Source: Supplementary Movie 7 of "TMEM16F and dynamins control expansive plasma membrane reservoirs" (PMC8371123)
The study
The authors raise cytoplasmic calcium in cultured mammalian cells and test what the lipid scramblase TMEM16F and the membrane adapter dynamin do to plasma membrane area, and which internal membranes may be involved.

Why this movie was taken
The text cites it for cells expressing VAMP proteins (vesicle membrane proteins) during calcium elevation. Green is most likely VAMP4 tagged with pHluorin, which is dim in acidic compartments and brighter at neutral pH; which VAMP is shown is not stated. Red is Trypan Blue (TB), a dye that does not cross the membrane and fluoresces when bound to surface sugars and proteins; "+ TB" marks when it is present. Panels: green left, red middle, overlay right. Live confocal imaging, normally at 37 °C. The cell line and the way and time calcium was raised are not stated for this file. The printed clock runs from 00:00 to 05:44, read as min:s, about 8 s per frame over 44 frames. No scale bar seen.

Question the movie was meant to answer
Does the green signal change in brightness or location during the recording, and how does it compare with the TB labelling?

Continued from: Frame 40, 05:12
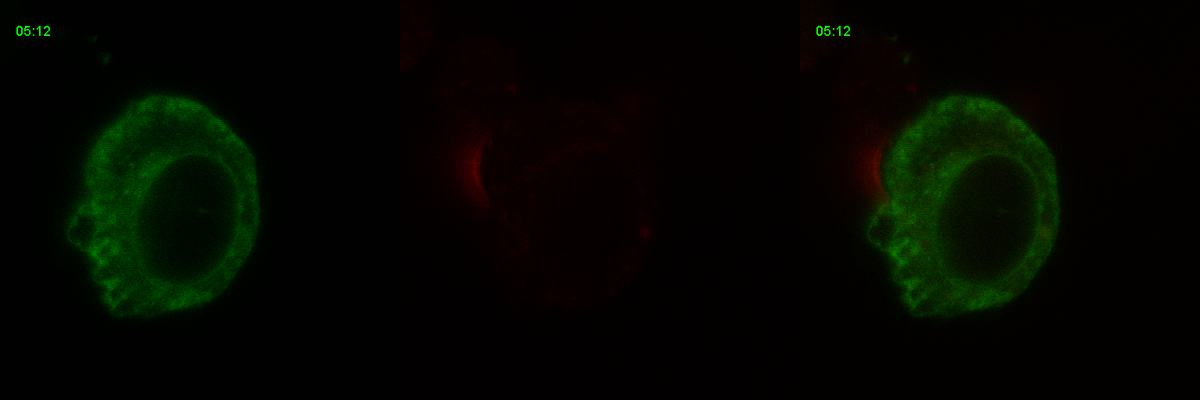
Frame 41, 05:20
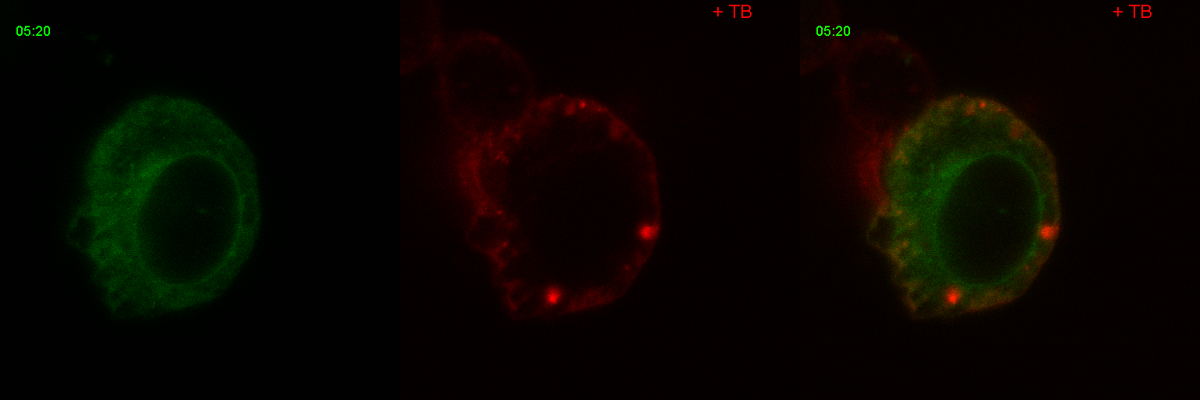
The calcium-exposed cell again has extensive dye-accessible membrane beneath its edge. Within one interval of "+ TB" returning, Trypan Blue marks a broad, uneven cortical band, the small folds along the indented margin and two especially bright bodies, with total labelling nearly three times the baseline exposure. The neighbour's rim stays thin and no brighter. Labelling this fast again favours pockets already open to the medium. One bright body sits where the last retained body had been fading, so that pocket is probably open now, unless a new one formed there.

As dye arrives, reporter beneath the surface dims by about 30%, most along the folds and bulge, while the perinuclear band holds up. This repeats the dimming seen after the first calcium exposure and absent before calcium, and strengthens the case that VAMP now faces the medium around most of the cell. It does not say whether vesicles fused or closed invaginations opened. The two bright bodies had no more reporter than their surroundings even before the dye returned, so they are probably not VAMP-rich membrane.

Dye faintly outlines the bulge and leaves its interior dark, consistent with a plasma membrane bleb. The interior still excludes dye. The dye-marked outline encloses about a tenth more area than during the earlier exposures, so the cell has modestly enlarged in this section.

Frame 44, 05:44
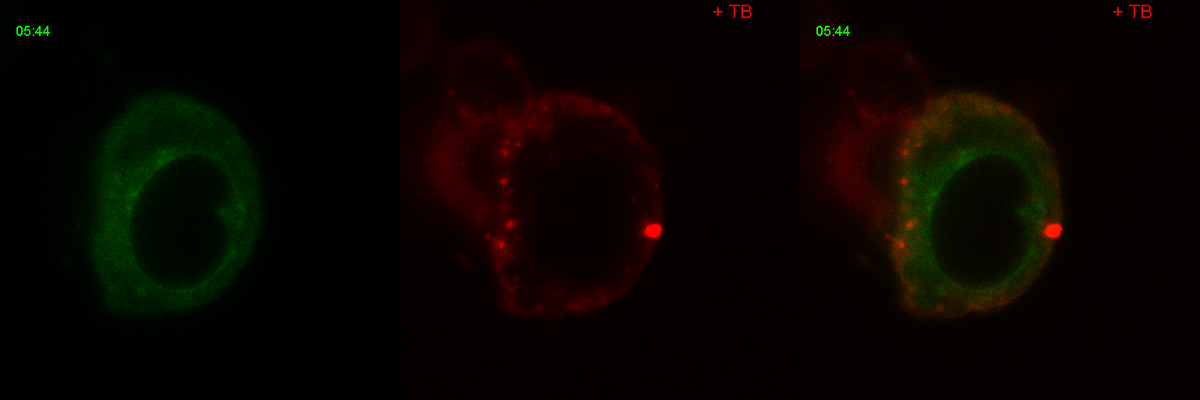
The calcium-exposed cell keeps loading its cortical bodies with dye while the rest of its surface stays near plateau. From 05:20 to 05:36 the two bright bodies strengthen, mostly by 05:28 and to the limit of the display, whereas the cortical band and the neighbour's rim both rise only about a tenth. Slow filling through narrow necks or continued recruitment of dye-binding membrane could explain this; neither body moves clearly inward. Peripheral reporter stays dim while dye is present.

At 05:44 the bulge, folds and lower body vanish together, a row of dye-bearing spots appears along a smoother margin, and the neighbouring material blurs. This is almost certainly a new optical section, so it is not evidence of retraction or fusion. The nuclear rim now shows a reporter-bearing notch, probably another fold of the envelope.

Dye-accessible pockets therefore occur in this plane too. The movie ends with extra surface-connected membrane and, from the reversible dimming of peripheral reporter, good support for VAMP reaching part of it. The absence of a bright surface rim in these dye frames is not evidence against delivery, because the dye would quench it.

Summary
The cell cycles VAMP, probably VAMP4, among internal membranes, and its pHluorin tag should brighten if acidic compartments open to the medium. Trypan Blue reports membrane open to the medium and can also quench exposed GFP (PMC13252647). At rest (00:00–00:48) the reporter is cytoplasmic, perinuclear and at the nuclear rim. Trypan Blue labels a thin surface line at 00:56 that washes off by 01:28, leaving no bright bodies inside and the reporter's brightness unchanged.

After "2 mM Ca" appears (01:52), reporter brightens around nearly the whole periphery and a bleb-like bulge grows. When dye returns (02:40), it marks a broader, uneven rim and cortical bodies, and peripheral reporter dims reversibly. Some bodies outlast washout at 03:28 before slowly fading. A second exposure (04:24) renews the peripheral brightening within 8 s, speeds dye loss from the bodies, and is followed by a hollow bulge, folds and about 11% growth of the cell's profile. Dye labels still more cortical membrane from 05:20; a focal shift alters the view at 05:44. Calcium therefore probably opens surface-connected membrane, while the dye stays out of the cytoplasm and nucleus.

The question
Yes, the reporter changes in brightness and location. Beneath the surface it rises about 20% within 8 s of the first calcium label and over 30% by 02:16, and about 25% within 8 s of the second, as a broad uneven band and not a sharp line. Perinuclear signal weakens during the first response, perhaps partly from a changed section, but not clearly during the second. The dye gives the strongest evidence: peripheral reporter is unaffected before calcium (00:56), but dims about 30% on both later exposures (02:40, 05:20) and recovers at washout (03:28). Much of the peripheral VAMP has therefore probably become exposed to the medium, by fusion or by opening of closed invaginations.

Trypan Blue changes more. Total labelling in this section about doubles by 02:56 and is more than three times baseline by 05:36, mostly in a thick rim and cortical bodies. Some early bodies coincide with reporter patches, but the brightest late ones sit where reporter is ordinary even without dye, so VAMP membrane need not supply all of the new area. How much it contributes, and TMEM16F's role, are untested here.

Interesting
1. The neighbouring cell, with almost no reporter, keeps a thin dye rim of unchanged brightness after calcium. It may lack calcium entry or TMEM16F, or reporter expression may alter the response. The difference is clear, but this is one pair and the cause is a guess. Calcium imaging with TMEM16F staining across many cells, with and without reporter, would test it.

2. A dye-accessible body on the nuclear side of the cortex reappears at about the same place (03:28, fading to 05:12, bright by 05:20–05:44). It lost about 40% of its signal in 48 s before the second calcium exposure, then about a third in one 8 s interval at 04:32, as the other bodies faded with it. It could be a lasting narrow-necked invagination whose neck widens with calcium. Confidence is moderate, because a new pocket could form there and the solution change could speed washout. Z-stacks, dyes of different sizes and electron microscopy would test it, as would dynamin inhibition and a solution change without calcium.

3. The bulge fills with diffuse reporter after the first exposure but stays hollow about 40 s into the second (05:12). ER may follow a bleb only sometimes, or the dark space may be a swollen compartment. Confidence is low. Separate ER, actin and plasma membrane markers in three dimensions would distinguish these.

